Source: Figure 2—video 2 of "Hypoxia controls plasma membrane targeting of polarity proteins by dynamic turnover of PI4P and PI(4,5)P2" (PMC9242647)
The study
The authors image living Drosophila ovaries ex vivo, and cultured human cells, with genetically encoded lipid and ATP sensors, to test how low oxygen or ATP inhibition affects the phosphoinositides PI4P and PIP2 and proteins at the plasma membrane.

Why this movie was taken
It tests the role of PI4KIIIα, a kinase that makes PI4P from PI. The tissue is a mosaic follicular epithelium from a dissected ovary. PI4KIIIα-RNAi cells are marked by RFP (magenta); unmarked cells are wild type and serve as internal controls. All cells express PLC-PH::GFP (green), a sensor that binds PIP2. Left: merge; right: GFP alone. The ovary sits in a gas chamber flushed with 0.5% O2/99.5% N2 (hypoxia), then with normal air (reoxygenation). Confocal imaging at 25 °C. The clock is hr:min:sec, from 00:00:00 to 01:16:20; its colour differs between the first and last frames, which is not explained. The time of the gas switch and the frame interval are not stated; no scale bar is visible.

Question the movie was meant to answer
How does the PIP2 sensor's distribution behave during hypoxia and reoxygenation, and does it differ between RNAi and wild-type cells?

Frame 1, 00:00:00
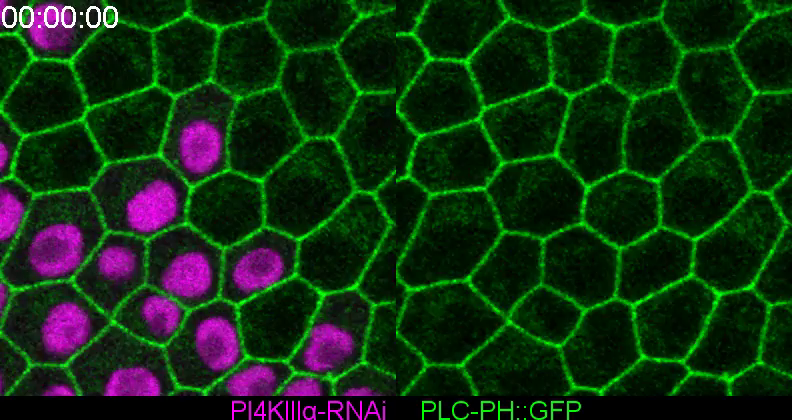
The follicular epithelium is a single sheet of polygonal cells that encloses the developing germline. Each cell keeps PIP2 on the inner leaflet of its plasma membrane, where the lipid's negative charge helps hold proteins with basic surfaces and supports cortical actin and trafficking. PIP2 is made in two ATP-consuming steps: PI4KIIIα converts PI to PI4P, then a PIP5-kinase converts PI4P to PIP2, while phosphatases and phospholipase C remove it. Lowering oxygen should cut ATP and test how far this pool depends on continued synthesis, and the RNAi cells ask whether PI4KIIIα supplies it.

At the start, PIP2 appears abundant at the plasma membrane in both genotypes: PLC-PH::GFP outlines every cell and is only faint in the cytoplasm. The RNAi cells, identified by RFP concentrated in their nuclei, form a patch among wild-type neighbours. Each border combines two apposed membranes, so borders between two RNAi cells are the cleanest test, and these look about as strong as wild-type borders. Knockdown has therefore not visibly depleted resting PIP2. Residual kinase, another PI4P source or slow PIP2 turnover could explain this, and the frame cannot distinguish them. Nothing here yet shows a hypoxic response.

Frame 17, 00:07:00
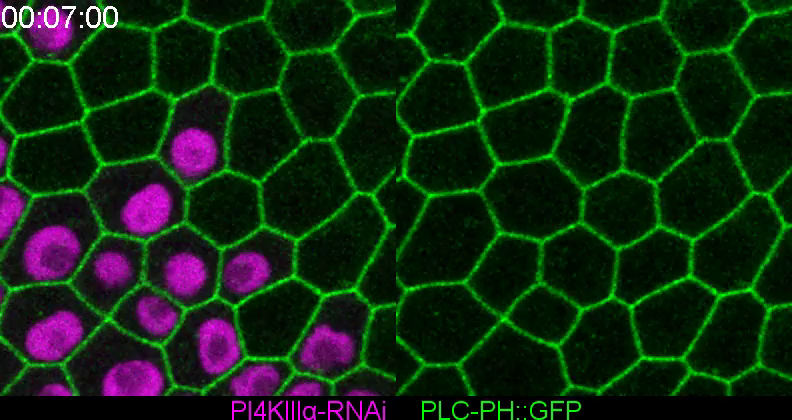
Both genotypes still hold PIP2 at the plasma membrane after seven minutes: PLC-PH::GFP traces continuous borders between RNAi cells as strongly as between wild-type cells, and neither set has weakened. If hypoxia has already begun, synthesis has not yet fallen far enough behind PIP2 removal to strip the membrane, even where PI4KIIIα is knocked down. The gas switch is not timed, so this cannot be read as resistance.

What does change is the cytoplasm. Its faint, patchy sensor haze is steady for five minutes and then drops by more than a quarter between five and seven minutes, in RNAi and wild-type cells alike. The haze probably combines unbound sensor with some on internal or obliquely cut membranes. More sensor binding these borders does not explain the drop, because the borders do not brighten and total PLC-PH::GFP in the plane falls too. A step this sudden also does not suit bleaching; a small focus shift or loss of sensor from internal membranes remains possible. In any case, this is the opposite of the sensor release into the cytoplasm expected from PIP2 loss.

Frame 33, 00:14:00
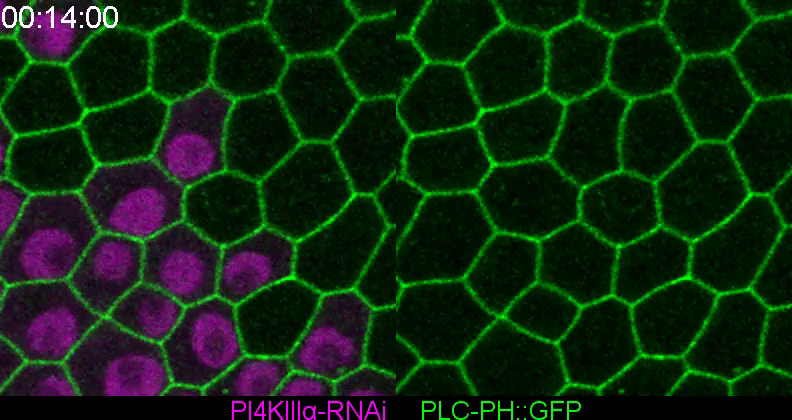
The RNAi cells are losing their ability to keep RFP in the nucleus, the first sign that energy stress has probably begun. RFP stays strongly nuclear until about eight minutes, is clearly fading by ten, then falls faster while the cytoplasm around it brightens; by 14 minutes the nuclear signal has dropped by about a third and the cytoplasmic signal has risen by more than half. That reciprocal change means redistribution, which bleaching alone would not produce. If this RFP carries a nuclear-import signal, as its location suggests, its retention depends on continual import driven by the RanGTP gradient; falling ATP would lower GTP and let RFP leak out through the nuclear pores. Wild-type cells lack RFP, so the frames cannot show whether they respond at the same time.

PIP2 nevertheless persists at the plasma membrane in both genotypes: PLC-PH::GFP borders remain continuous, with no clear rise in the cytoplasm. PIP2 removal may have slowed along with synthesis, or its remaining supply may tolerate lower ATP than nuclear import does.

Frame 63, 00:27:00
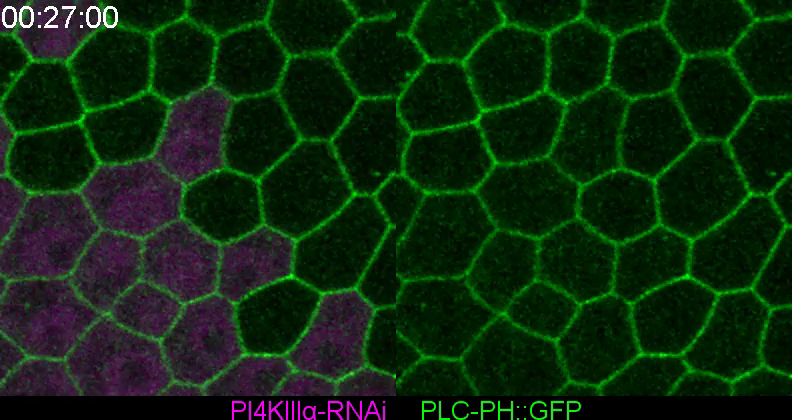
Both genotypes are now losing PIP2 from the plasma membrane, and the PI4KIIIα-RNAi cells are ahead. From about 20 minutes PLC-PH::GFP weakens along RNAi–RNAi borders and a sensor haze builds in those cells' cytoplasm; wild-type borders begin to weaken two to three minutes later and more slowly. By 27 minutes RNAi–RNAi borders have lost nearly half their strength and wild-type borders about a quarter, with wild-type interiors brightening less. Loss at the membrane with gain inside points to sensor release, and because both genotypes share the same gas and illumination, neither bleaching nor focus readily explains the difference. Every border remains traceable.

Nuclear retention of RFP fails first: RFP is nearly even between nucleus and cytoplasm by about 20–23 minutes, consistent with deepening energy stress. Probably, falling ATP slows PI4P synthesis everywhere, but knockdown leaves too little PI4KIIIα to keep pace with PIP2 removal. The intact resting pool therefore hid a reduced reserve; wild-type cells still resupply enough PIP2, or remove it slowly enough, to keep most of theirs.

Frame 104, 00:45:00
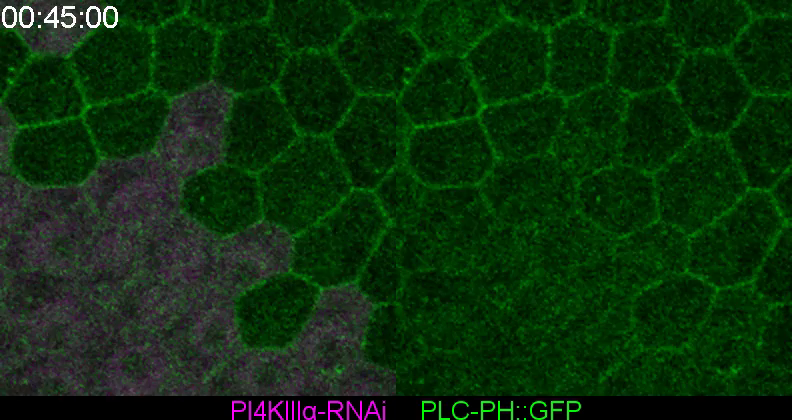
The PI4KIIIα-RNAi cells have now nearly emptied their plasma membranes of detectable PIP2, while the wild-type cells, declining on the same course, keep about a quarter of theirs. PLC-PH::GFP along RNAi–RNAi borders reaches half its starting strength at about 28 minutes, is faint and broken by 39 and almost untraceable by 45, while diffuse sensor fills those cells. RFP still stops sharply at wild-type neighbours, so the RNAi cells have not burst; the sensor has lost its membrane anchor.

Wild-type borders fall to half at about 36 minutes, some eight minutes later, and their interiors brighten as they fade. Total sensor signal in the plane rises, so this is release rather than bleaching. Even a wild-type cell largely surrounded by RNAi cells keeps a weak outline and a darker interior, so the protection is largely cell-autonomous.

Probably, oxygen is still low and falling ATP limits PIP2 resynthesis in both genotypes, with knockdown bringing the collapse forward. PI4KIIIα therefore seems to help sustain PIP2 under energy stress, though residual kinase or other PI4P sources may contribute.

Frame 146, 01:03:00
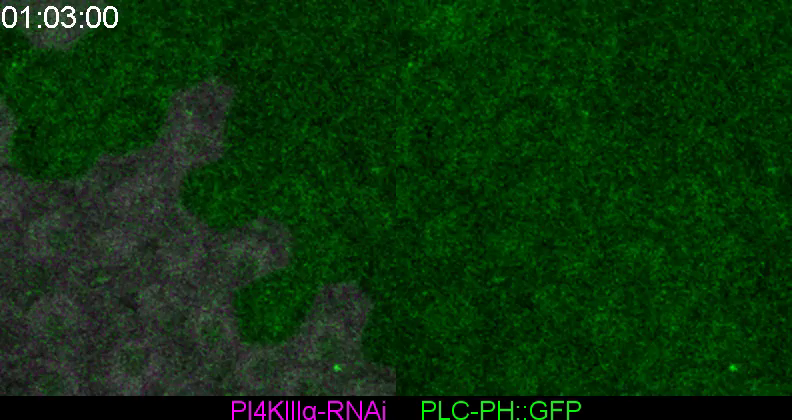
The wild-type cells have now lost detectable plasma-membrane PIP2 as well, so normal PI4KIIIα levels delayed the collapse but did not prevent it. PLC-PH::GFP does not leave all wild-type borders at once: cells beside the RNAi clone lose their outlines first, by about 51 minutes, while those farther away keep thin, broken outlines to about 54 and fragments to 57–60, with none at 63. Diffuse sensor fills the cell interiors meanwhile, which bleaching alone would not produce. The wild-type cell among RNAi neighbours is among the early ones, losing its outline only about six minutes after the RNAi–RNAi borders became untraceable, perhaps because most of its borders carry a single PIP2-bearing membrane and so drop below detection sooner.

The epithelium itself stays intact: RFP still ends sharply at the old clone boundaries and remains dispersed within the RNAi cells. One bright sensor punctum appears in RNAi territory at about 54 minutes and persists.

Probably ATP has fallen too low for even a full complement of PI4KIIIα and PIP5-kinase to match PIP2 removal. PLC activity could contribute, since its product IP3 also competes for this PH domain. Small PIP2 pools may persist below detection. Neither genotype shows recovery yet.

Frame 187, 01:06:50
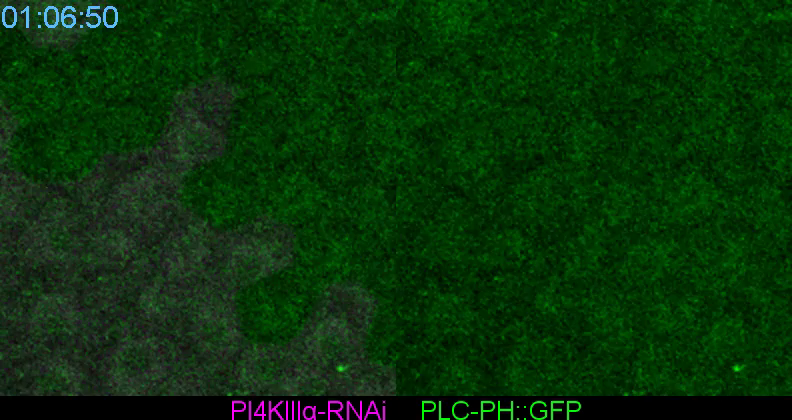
Neither genotype has visibly rebuilt its plasma-membrane PIP2: PLC-PH::GFP stays diffuse in wild-type and RNAi cells alike, and no cell outline returns. At 01:04:00 the clock changes colour and its step shortens from one minute to ten seconds, which probably marks the switch to air, though the movie does not say so. If it does, the first three minutes of reoxygenation are not enough for detectable recovery. Oxygen must first reach the cells and mitochondria must restore ATP; PI4P and then PIP2 must be remade before the sensor can rebind.

The RNAi cells still keep their RFP behind sharp boundaries with wild-type neighbours, so the epithelium remains intact. RFP dims by about a third across the clone without any change in its nuclear share, so nuclear import shows no recovery either. PLC-PH::GFP does not dim, and the fall starts with the denser imaging, so light-driven loss of RFP fluorescence, permanent or reversible, explains it better than loss of protein.

The persistent loss cannot yet separate a lag before recovery from lasting damage. Borders returning in either genotype would show that the synthesis pathway had survived.

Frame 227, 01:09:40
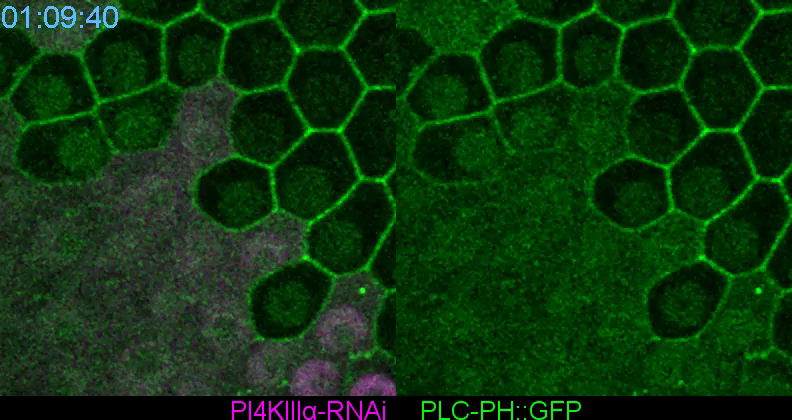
Wild-type cells are rapidly rebuilding plasma-membrane PIP2, so their synthesis pathway survived the collapse. Recovery sweeps cell by cell from one side of the epithelium from about 01:07:20, and nearly every visible wild-type cell has an outline by 01:09:40. Each switches within roughly a minute: PLC-PH::GFP returns to the border and the cytoplasm clears, while sensor that had entered the nucleus lingers, probably because exit through the pores is slower. The sweep probably follows oxygen entering and respiring cells crossing an ATP threshold, which supports reoxygenation having begun.

Most RNAi cells remain diffuse, whereas the wild-type cell among them regains its outline, so recovery is cell-autonomous. Its borders with RNAi cells are thin, as expected if only one of the two membranes has PIP2. The exception is the RNAi cells nearest the side that recovered first: sensor puncta gather there from about 01:09:00 and line up into a short, beaded RNAi–RNAi border.

RFP brightens again across much of the clone, so its earlier dimming was at least partly reversible. It re-enters nuclei in the leading RNAi cells from about 01:08:00, before most of them show PIP2 but after adjacent wild-type cells have theirs. Energy is therefore probably returning here, pointing to PI4KIIIα as the bottleneck, although slower energy recovery in RNAi cells remains possible.

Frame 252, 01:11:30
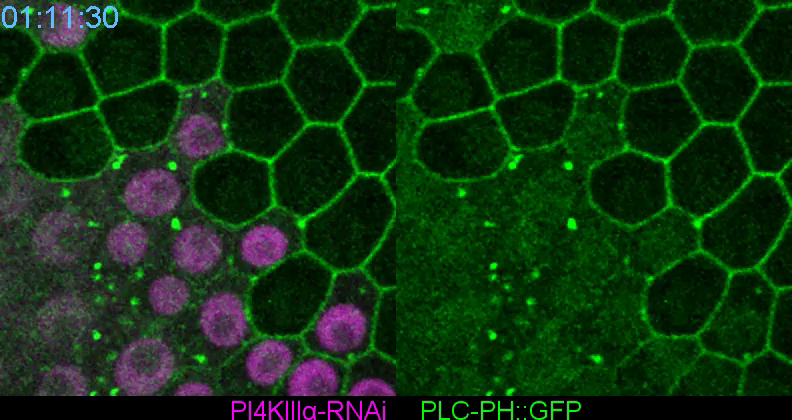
The RNAi cells are now beginning to rebuild PIP2, but they do so after their energy-dependent nuclear import returns. RFP re-enters nuclei in a wave from the side that recovered first and is strongly nuclear in most RNAi cells by 01:11:30, while the farthest are still catching up. Thin PLC-PH::GFP outlines become clear between the leading RNAi cells from about 01:10:20, but most RNAi–RNAi borders are still missing at 01:11:30. Within a cell, borders follow RFP re-entry by roughly one to two minutes. This supports PI4KIIIα limiting the rate of recovery; residual kinase or another PI4P source probably supplies the slow return.

Bright sensor puncta, so far confined to the leading cells, spread through the RNAi territory from about 01:10:30, moving inward with the wave and before most cells there have outlines. One looks like a small ring inside its cell, away from any border, which suggests an internal membrane bearing PIP2; others sit along cell edges and may be patches where PIP2 first returns to the plasma membrane. Wild-type cells show few or none.

Wild-type nuclei have meanwhile largely emptied of sensor, consistent with slow exit and rebinding at the restored membrane.

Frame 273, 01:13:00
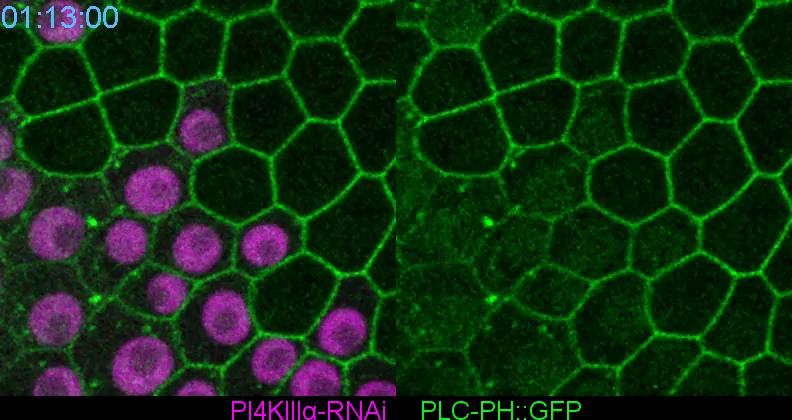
The RNAi cells are now rebuilding plasma-membrane PIP2 across most of the clone, so knockdown delays recovery without preventing it. Outlines spread from the cells that regained nuclear RFP first: central RNAi–RNAi borders emerge around 01:12:20 and are mostly continuous by 01:13:00, about four minutes behind the nearest wild-type cells. They remain thinner and dimmer, at roughly half of wild-type strength, and the farthest cells have only faint, broken borders, although their RFP is now strongly nuclear. That repeats the earlier order, import before PIP2, and again suggests that scarce PI4KIIIα slows synthesis once energy returns; residual kinase or another PI4P source could supply it.

The bright puncta thin out where outlines form, lingering mainly in the lagging cells, which suggests they are a transient stage of recovery. They may deliver lipid to the plasma membrane, or simply lose sensor to the growing PIP2 pool there; the frames cannot distinguish these. Sensor haze persists over recovering RNAi nuclei while their cytoplasm clears, matching the slow nuclear exit seen in wild-type cells.

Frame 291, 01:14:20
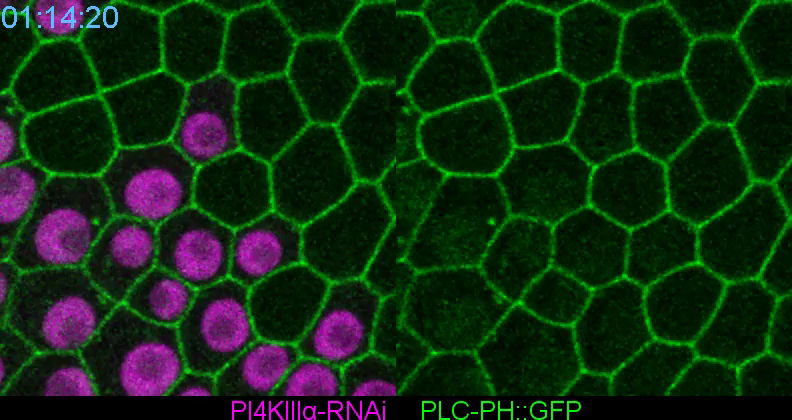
The PI4KIIIα-RNAi cells have now restored plasma-membrane PIP2 across the whole visible clone, roughly four minutes after the wild-type cells. The farthest, slowest cells close the gap quickly: their broken PLC-PH::GFP borders become continuous by about 01:13:40–01:13:50, and by 01:14:20 RNAi–RNAi borders approach wild-type strength while the cytoplasm clears. RFP was already strongly nuclear and stays so, so this late phase is lipid resynthesis catching up after nuclear import had recovered.

The puncta fade over the same period, leaving one clear spot beside a lagging cell, which strengthens the view that they are transient. Sensor haze still lingers over the last cells' nuclei, as in the earlier recoveries.

Knockdown therefore seems to limit how fast PIP2 is rebuilt more than the level finally reached, matching the near-normal resting pool at the start. Residual kinase or another PI4P source probably suffices once ATP is available. Once most sensor is bound, however, border brightness may hide remaining differences in PIP2.

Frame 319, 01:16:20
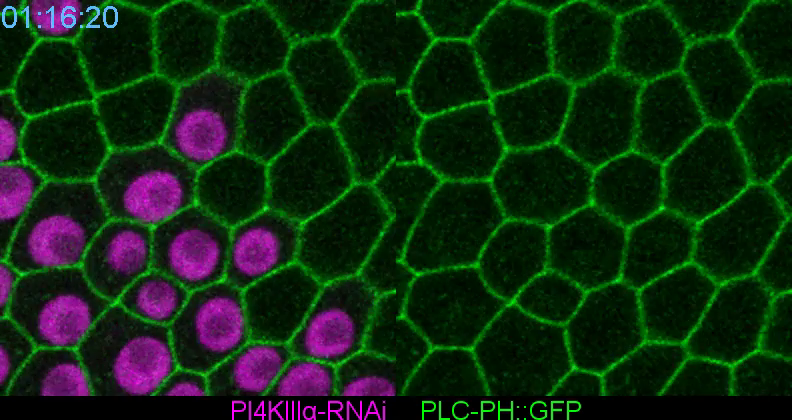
The PI4KIIIα-RNAi cells finish their recovery and both genotypes settle with PIP2 held at the plasma membrane in the pattern seen at the start. The last PLC-PH::GFP haze clears from the lagging cells, including over their nuclei, by about 01:15:20. The remaining puncta fade over the same period, leaving no obvious ones, as expected for a transient stage of recovery. RNAi–RNAi borders then stay continuous and equal to wild-type borders, RFP remains nuclear, and the same cells keep their places in the epithelium, so the collapse was reversible. Borders of both genotypes stand out about a quarter to a third less than at the start; because the shortfall is shared and total sensor signal is also lower, bleaching or focus may account for it.

Across the whole cycle, knockdown brought half-loss of PIP2 forward by about eight minutes and delayed its return by more than four, while barely changing the sensor's resting pattern. PI4KIIIα therefore probably sets how fast PIP2 can be resupplied, a limit exposed when energy is scarce or the pool must be rebuilt. Residual kinase or another PI4P source probably supports the final level. One clone and a sensor that may saturate cannot exclude smaller differences in PIP2.

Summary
Follicle cells keep PIP2 at the plasma membrane by balancing its removal against ATP-dependent synthesis from PI through PI4P. At 00:00:00 both genotypes had equally strong PLC-PH::GFP borders, so PI4KIIIα knockdown did not visibly deplete resting PIP2. Energy stress probably showed first in RNAi cells as RFP leaving nuclei from about 8 minutes. RNAi–RNAi borders weakened from about 20 minutes, were at half strength by 28 and almost untraceable by 45. Wild-type borders weakened from about 23 minutes, reached half by 36 and vanished by 63, those beside the clone first, as sensor filled the cells.

The epithelium stayed intact, and recovery began near 01:07:20, about three minutes after the clock change that probably marks the return of air. Nearly all wild-type cells had outlines by 01:09:40. RNAi cells first re-imported RFP, passed through a stage with bright sensor puncta, and rebuilt borders from about 01:09 in the leading cells to 01:14:20 in the last. By 01:16:20 the genotypes matched again. PI4KIIIα therefore probably sets how fast PIP2 is resupplied, while residual kinase or another PI4P source supports the resting level.

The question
The PIP2 sensor leaves the plasma membrane for the cell interior during presumed hypoxia and returns during presumed reoxygenation, in both genotypes. RNAi cells lose it about 8–10 minutes earlier (half-loss 28 against 36 minutes, 85% loss 41 against 51) and regain half of it about four and a half minutes later. The movie answers this clearly for sensor distribution: borders match at 00:00:00, RNAi borders are weaker at 00:27:00, both are lost at 01:06:50, only wild-type outlines are complete at 01:11:30, and both are restored at 01:16:20. It answers only partly for mechanism. The gas switches are not labelled, ATP and PI4P are not measured, IP3 could displace the sensor, and one clone cannot exclude off-target RNAi effects.

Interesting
1. RFP leaves RNAi nuclei before PIP2 visibly falls and returns one to two minutes before their borders do. Yet wild-type neighbours regain PIP2 before adjacent RNAi nuclei refill, so import need not simply tolerate lower energy than normal PIP2 synthesis; RFP may just accumulate slowly, or RNAi cells may recover energy later. The order is clear, the cause is not, and wild-type cells lack RFP. Test: express nuclear RFP and an ATP sensor in both genotypes.

2. Bright sensor puncta appear in recovering RNAi territory, with one present from about 00:54, and fade as borders return. Similar puncta appear in recovering rbo-RNAi cells in another movie of this study, and fewer, fainter ones in its noisier PI4K-3KD movie. They could be endosomes making PIP2 with another PI4-kinase, or plasma-membrane patches; their transience is clear, their identity uncertain. Test: image them with membrane and endosome markers and a PI4P sensor, in three dimensions.

3. Wild-type cells lose PIP2 over more than 20 minutes but each regains it within about a minute, in a sweep across the tissue. This could reflect an ATP threshold crossed as oxygen enters. The asymmetry is clear; the threshold is a guess. Test: image ATP and PIP2 together while reversing gas direction or ramping oxygen.

